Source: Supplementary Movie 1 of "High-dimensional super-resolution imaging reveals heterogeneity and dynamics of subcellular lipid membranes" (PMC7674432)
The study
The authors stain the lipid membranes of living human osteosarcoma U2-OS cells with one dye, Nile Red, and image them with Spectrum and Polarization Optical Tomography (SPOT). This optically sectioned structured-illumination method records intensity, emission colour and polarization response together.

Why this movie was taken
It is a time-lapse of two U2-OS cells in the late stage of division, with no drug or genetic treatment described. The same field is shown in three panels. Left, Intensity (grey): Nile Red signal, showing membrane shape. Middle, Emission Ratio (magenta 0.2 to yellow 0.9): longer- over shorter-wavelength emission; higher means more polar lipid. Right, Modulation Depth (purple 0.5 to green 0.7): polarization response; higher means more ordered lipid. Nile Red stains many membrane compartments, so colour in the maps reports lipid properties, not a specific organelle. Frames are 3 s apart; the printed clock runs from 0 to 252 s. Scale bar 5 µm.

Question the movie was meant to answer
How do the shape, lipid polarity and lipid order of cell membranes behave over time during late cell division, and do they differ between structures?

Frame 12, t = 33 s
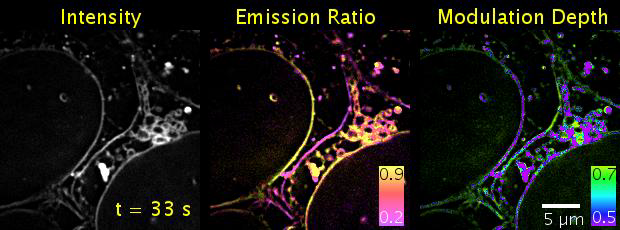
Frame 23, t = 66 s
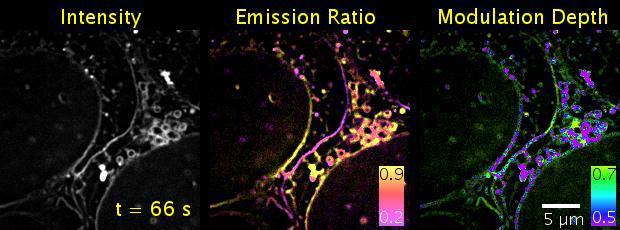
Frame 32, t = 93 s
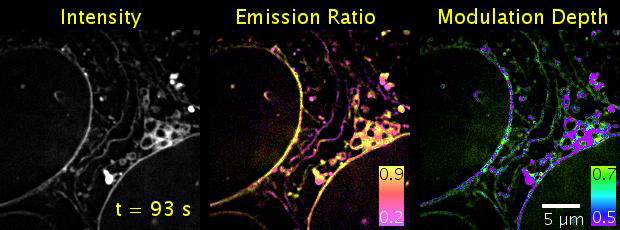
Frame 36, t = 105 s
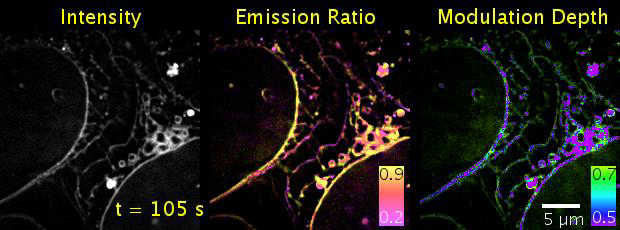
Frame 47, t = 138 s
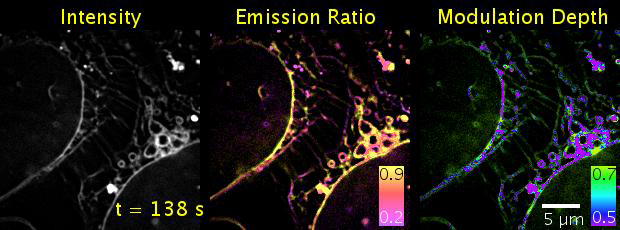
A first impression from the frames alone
A quiet cell-cell contact parts within about 6 s, with recoil on both sides that then slows. Seen: the boundary is one smooth line for 84 s. It becomes two wavy, dimmer membranes by 87-93 s. The gap keeps widening and both nuclear edges recede in opposite directions, fastest at first. Known: cells under cortical tension recoil with a decaying speed when an adhesion or other restraint is lost. Inference: a sudden mechanical release occurred, such as junction failure, loss of substrate adhesion, a burst of contractility, or retraction caused by light or dye stress. The background mentions no such event, and it is far faster than ordinary daughter-cell spreading. The wavy membranes right after parting suggest slack membrane once the contact was lost.

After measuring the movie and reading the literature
Two touching cells suddenly spring apart
In one recording of two touching cells, the shared boundary stays closed for 84 seconds, then within one 3-second frame it starts to open and both nuclei recoil from it like released springs, leaving fine strands across the gap.

What cannot be tested comes first: this is one event, in one movie and one optical plane, at 3 s per frame and with no adhesion or myosin marker. Its cause is therefore open.

What is seen is clear. For 84 seconds two flat cells lie along a shared boundary that appears as a single line. There is slow creep, and a focus wobble at 63-78 s, but no parting. Between 84 and 87 s this changes. The left nuclear edge moves away from the contact at 7 of 7 well-fitted points and the right edge at 5 of 5; three further fits failed. The boundary opens as a lens near its bend at 3 of 15 cuts, and by 90 s is double at about 13 of 15. Both nuclei then slow along an exponential with a time constant of 14-19 s, on 4 of 4 usable lines. The membranes are nearly 4 µm apart on one line by 120 s. The right membrane does not share the slowing: it decelerates on only 1 of 3 lines.

A focus change is not enough. The earlier wobble acts as a control: new spots appear in the nucleus and its envelope blurs, but the contact stays a single line, even where one automated fit had broadened. Landmarks inside the left nucleus barely move then, yet shift by 0.7-1.5 µm after release and stay there. Only one direction of defocus was sampled, so a z-stack would still help.

My first draft argued that the nuclei move before the contact. Dense cuts went against this: at the lens the left membrane moves as far as the nucleus, or farther, in the first frame. Contact failure and retraction by contraction or lost substrate adhesion are now about equally likely. Cells cut from a dish round up over 8-80 s (PMC4157833), so the time scale is ordinary. Light or dye stress is possible but untested.

The source paper shows the parting in Fig. 4b and reports lipid readouts, not motion. Its clock seems, by eye, about 42 s behind the movie. It dates nanotubes to about two minutes after parting; some strands are visible by 102-120 s, which fits bridges left by separating cells (PMC13237313). No midbody is seen and the nuclei are large, so late division is not demonstrated in this plane (inference). What is new is the kinetics of a single event of a known kind.

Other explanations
1. Focus or z change as the whole explanation: about 5%. FOR: a focus excursion did occur at frames 22-27; only one direction of defocus was sampled, and one automated fit, at (128,125), broadened to 0.82-0.87 µm in frames 24-25. AGAINST: inspected directly, the contact is a single line in frames 20-29, and the extra peak is a separate structure beside it that is still there at frame 28. During the excursion the inner-nuclear spot and ring moved 0-1 px; after release they moved 5.5 and 11 px and did not return. A full z-stack test cannot be run.

2. Stage drift or splice: under 1%. Opposite motions; smooth correlations on either side.

3. Ordinary late-division separation (the authors' label): about 10% as a sufficient account; compatible with mechanical release. FOR: the authors say so. AGAINST (inference): large nuclei with complete envelopes, a broad contact, a third cell at the junction, and no midbody seen in this plane. Whether the cells are sisters cannot be decided.

4. Light or dye stress as a trigger: about 30% as a contributor, untested. FOR: ring-shaped mitochondria and the paper's 'cristae dissociation' in this recording; photosensitised HeLa mitochondria swell at 50-75 s (PMC10691360); toxicity was raised by a reviewer and answered with citations. AGAINST: rings are present at the first frame, there is no bleaching, and unsensitised controls in PMC10691360 were unchanged.

5. Lipid remodelling as the force that parts the membranes: about 5%. The recoil of nuclei by about 2 µm needs another force source (inference). Lipid values were not re-measured here.

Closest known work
NEAREST OPENED: PMC7674432 (source): the same event and strands, with lipid readouts. Left as new: only the kinetics of this one event (onset within 3 s, tau 14-19 s, lens-first opening, graded nuclear displacement).

PMC4157833 (opened): fibroblasts cut from their substrate round up with time constants of 8-80 s. Same kind of recoil and time scale; differs in applied trypsin, whole single cells, no cell-cell contact.

PMC13237313 (opened): review; cells moving apart after contact leave bridges that become TNTs. Same for the strands; no recoil kinetics in the parts read.

PMC10691360 (opened): photo-oxidative mitochondrial swelling under SIM with an added photosensitiser; bears on the stress rival only.

PMC11567556 (opened): organoid phototoxicity; the searched words gave nothing on retraction.

PMC10366990 and PMC8718804 (abstracts only): recoil after laser cuts in Drosophila; blue light and PC3 motility. Leads, not tests.

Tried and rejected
'Nuclei lead the contact, so the trigger lies elsewhere': withdrawn after dense cuts showed the lens already 0.64-0.90 µm open at 87 s. Focus change, drift and splice as the main cause: rejected. Failed tracks: Ltop and RN_C; LN point (99,100), two RN points, and several contact points whose single-Gaussian fit was unstable once the line doubled. Right-nucleus spot near x=195 is pinned by the panel edge after frame 32 and the second right-nucleus spot was not trustworthy. Top-right phase-correlation track: mobile clump. Ratio-panel close-up: uninformative. Automated strand count: not specific. Lipid values were not re-measured from compressed pseudocolour.

